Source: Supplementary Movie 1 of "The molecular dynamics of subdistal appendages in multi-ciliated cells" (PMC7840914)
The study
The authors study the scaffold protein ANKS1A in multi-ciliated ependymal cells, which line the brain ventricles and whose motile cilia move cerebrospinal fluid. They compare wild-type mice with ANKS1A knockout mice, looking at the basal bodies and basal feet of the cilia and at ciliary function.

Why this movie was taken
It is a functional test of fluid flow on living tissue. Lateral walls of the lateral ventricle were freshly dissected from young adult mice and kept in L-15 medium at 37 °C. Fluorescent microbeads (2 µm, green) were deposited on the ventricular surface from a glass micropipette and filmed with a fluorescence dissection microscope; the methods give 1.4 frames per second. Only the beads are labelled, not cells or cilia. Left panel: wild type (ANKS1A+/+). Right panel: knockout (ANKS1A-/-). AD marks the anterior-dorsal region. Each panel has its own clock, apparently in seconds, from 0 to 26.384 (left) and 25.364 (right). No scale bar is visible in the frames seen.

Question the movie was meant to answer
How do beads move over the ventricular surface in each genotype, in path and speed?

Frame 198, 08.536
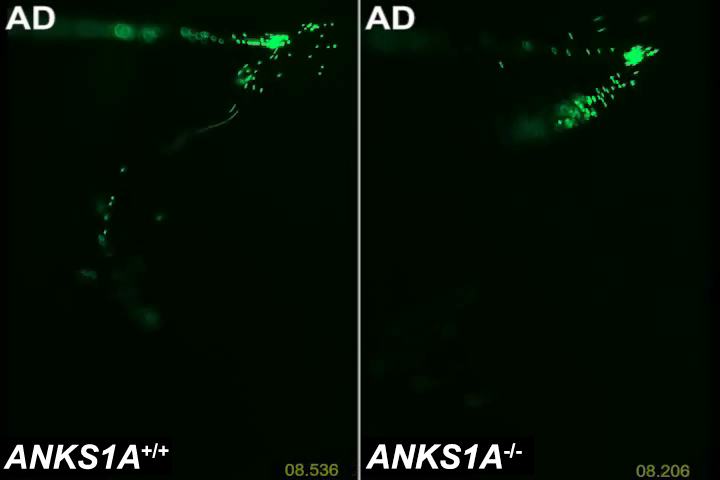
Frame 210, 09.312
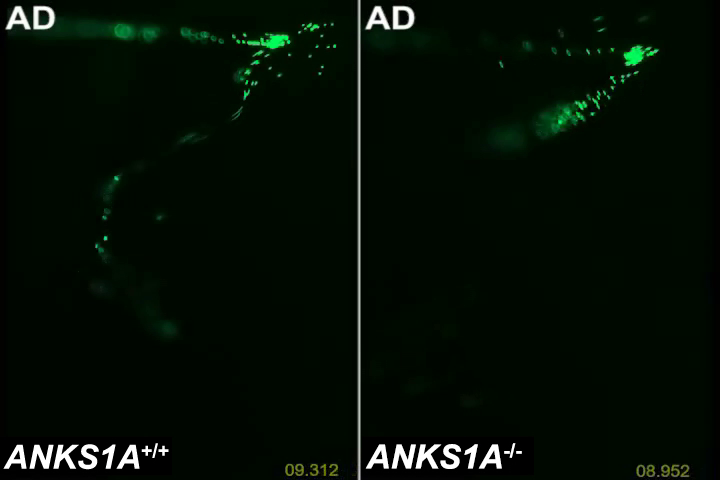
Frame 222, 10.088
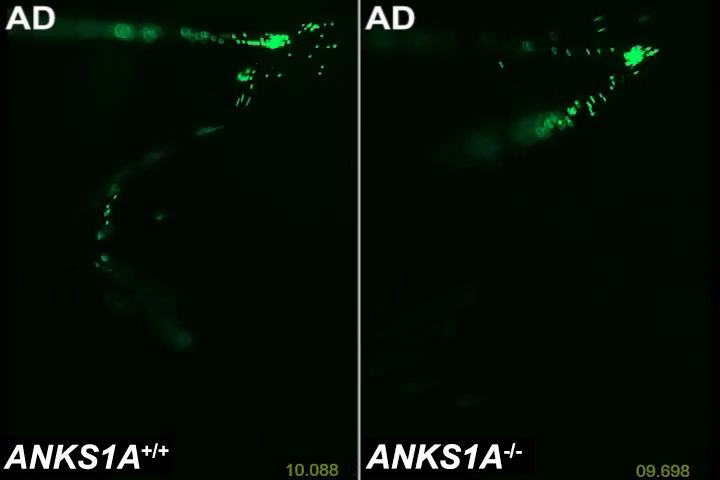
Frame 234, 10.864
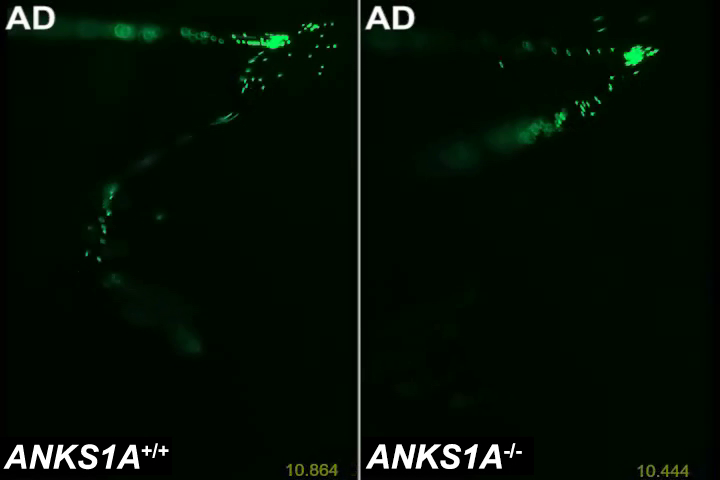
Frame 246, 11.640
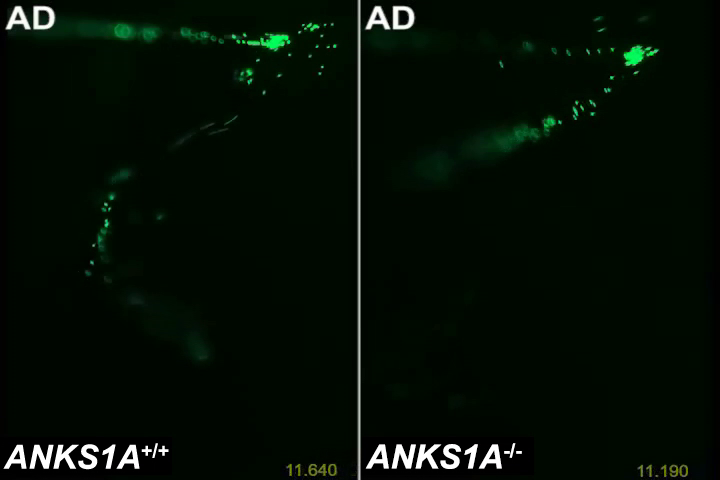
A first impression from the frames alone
Successive knockout beads cross the same place ever more slowly, while one late bead creeps at a nearly constant rate. Seen: close to one fixed bead, the main group moves about 0.04-0.05 field widths per exposure around 8-9 s. The later sharp clump moves about half that around 12-14 s. A last sharp bead moves only about 0.01 widths per exposure, in small, nearly equal steps from about 12 s to 24.6 s. Position along the path is therefore roughly controlled, which weakens the notes' caveat that fast and slow beads were at different places. Inference: either beads are sorted into layers of different speed, or the drive fades after ejection. The last bead's steadiness argues against continuing decay after about 12 s and favours layers. Puff momentum could still explain the early part.

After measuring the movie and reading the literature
Each knockout bead keeps its own speed
In one knockout recording, beads released at about the same time travel at different but nearly steady speeds, so later arrivals at a spot are slower because the beads sort themselves out, perhaps by height above the tissue, and not because the flow fades.

What is missing comes first: bead height was not measured, there was no second knockout release, and only one constitutive-knockout recording exists here. The claim is therefore limited to that recording.

The first reader saw beads cross the same place ever more slowly while one late bead crept steadily. Both are in the pixels. Passing speed falls from about 19-27 pixels per exposure at 5-7 s to 7-12 at 12-14 s, and the last sharp bead takes steps of about 3.1 pixels until 24.6 s without slowing.

Does the flow fade, or do the beads differ? If beads leave together and keep their own speeds, the slow ones must arrive late. Beyond the funnel near the source, none of six tracks with error estimates slows, five being flat and one speeding up; bead identity explains 96% of the variance in log speed over nine tracks. If the funnel is included, three of eight slow, two speed up and three are flat, so constancy is approximate. Simulated fading flows passed through the same tracking were recovered, so a real fade would have shown. Without any linking, 58 detections fit constant speeds from one release at exposure 5.5, when the bolus appears; fades with time constants up to 50 exposures fit worse, and only a fade too slow to matter (about 150 s) cannot be excluded. The reader's argument against continuing decay stands, and it extends to the early part.

The reader's positive claim, layers of different speed, is plausible but untested. The fast cloud passes a sharp fixed bead as a blur while the slowest bead stays nearly as small as the stuck beads, and further along slower beads are mostly sharper, with two exceptions. Nearer the source the relation is not significant (p=0.12, n=7).

It does not repeat in the one other mutant recording opened. In the inducible knockout of Movie 3, sharp beads lead, blurred ones lag, and two followed sharp chains slow along their path. That order is what a working ciliary wall would give, as in airway cilia where bead speed varies with height above the cilia (PMC5510807). A dragging wall in the constitutive knockout remains a weak possibility; a pipette leak or convection would look the same.

The paper pools beads without height or arrival time and reports a seven-fold drop to about 30 um/s; its merged picture shows the slow trail without comment. By my approximate scale this recording spans about 14 to 110 um/s, against roughly 15-45 plotted from three mice. Sorting in sheared flow is ordinary physics; the value is a caution about which beads are measured.

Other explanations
1. Drive fades after ejection. For: mean passing speed falls; 3 of 8 tracks slow when the funnel is included. Against: 2 of 8 speed up, 0 of 6 slow beyond the funnel, simulated fades would be seen, link-free fit is worse up to 50 exposures. A very slow fade (150 s or more) is not excluded but cannot explain an eight-fold spread within 20 s. Likelihood 0.04.
2. Lateral lanes. For: the plume starts wide. Against: beads of different speed later follow nearly one narrow path. 0.2 as main cause of the spread.
3. Wall contact or hindered motion of the slowest beads. For: they are sharp and pass beside stuck beads. Against: nearly equal steps, no stop-and-go. 0.25 as contributor.
4. Frame, drift or tracking artefact. Against: exposures were separated, fixed beads are still, the link-free test agrees. 0.03.
5. Steady outside drive (pipette leak, convection). Untested; fits everything seen and concerns what drives the stream, not the sorting.

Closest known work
PMC5510807 (opened) is nearest: airway cilia, bead speed against distance above the cilia is roughly parabolic, with a wall speed and zero at height h. Same: speed depends on height. Differs: airway, height measured, drive at the cilia; here height is only inferred and the order looks reversed. What is left as new: constant per-bead speeds and sorting in one ANKS1A knockout recording, a new instance of ordinary sheared flow.
PMC10924229 (opened): Kif6 mutant lateral-wall bead assay, slower, more tortuous beads; no arrival or height sorting in the passages read.
PMC7017332 (opened): third-ventricle cilia streams, several hundred um/s; no speed by height in the passages read.
PMC12344991 (abstract opening only): modelling of ciliary ventricular flow.

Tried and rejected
Fading drive, by linked tracks with simulated positive control and by link-free collapse with free release time (rejected up to 50 exposures). Time alone or position alone as explanation of speed (50% and 13% of variance). Gradient sharpness near x=185-228 (inconclusive). Blob area as defocus measure (spoiled by overlap with fixed beads). Wild-type streak length as a no-fading control (too irregular). Slow-means-sharp as a rule for both mutants (failed in Movie 3).

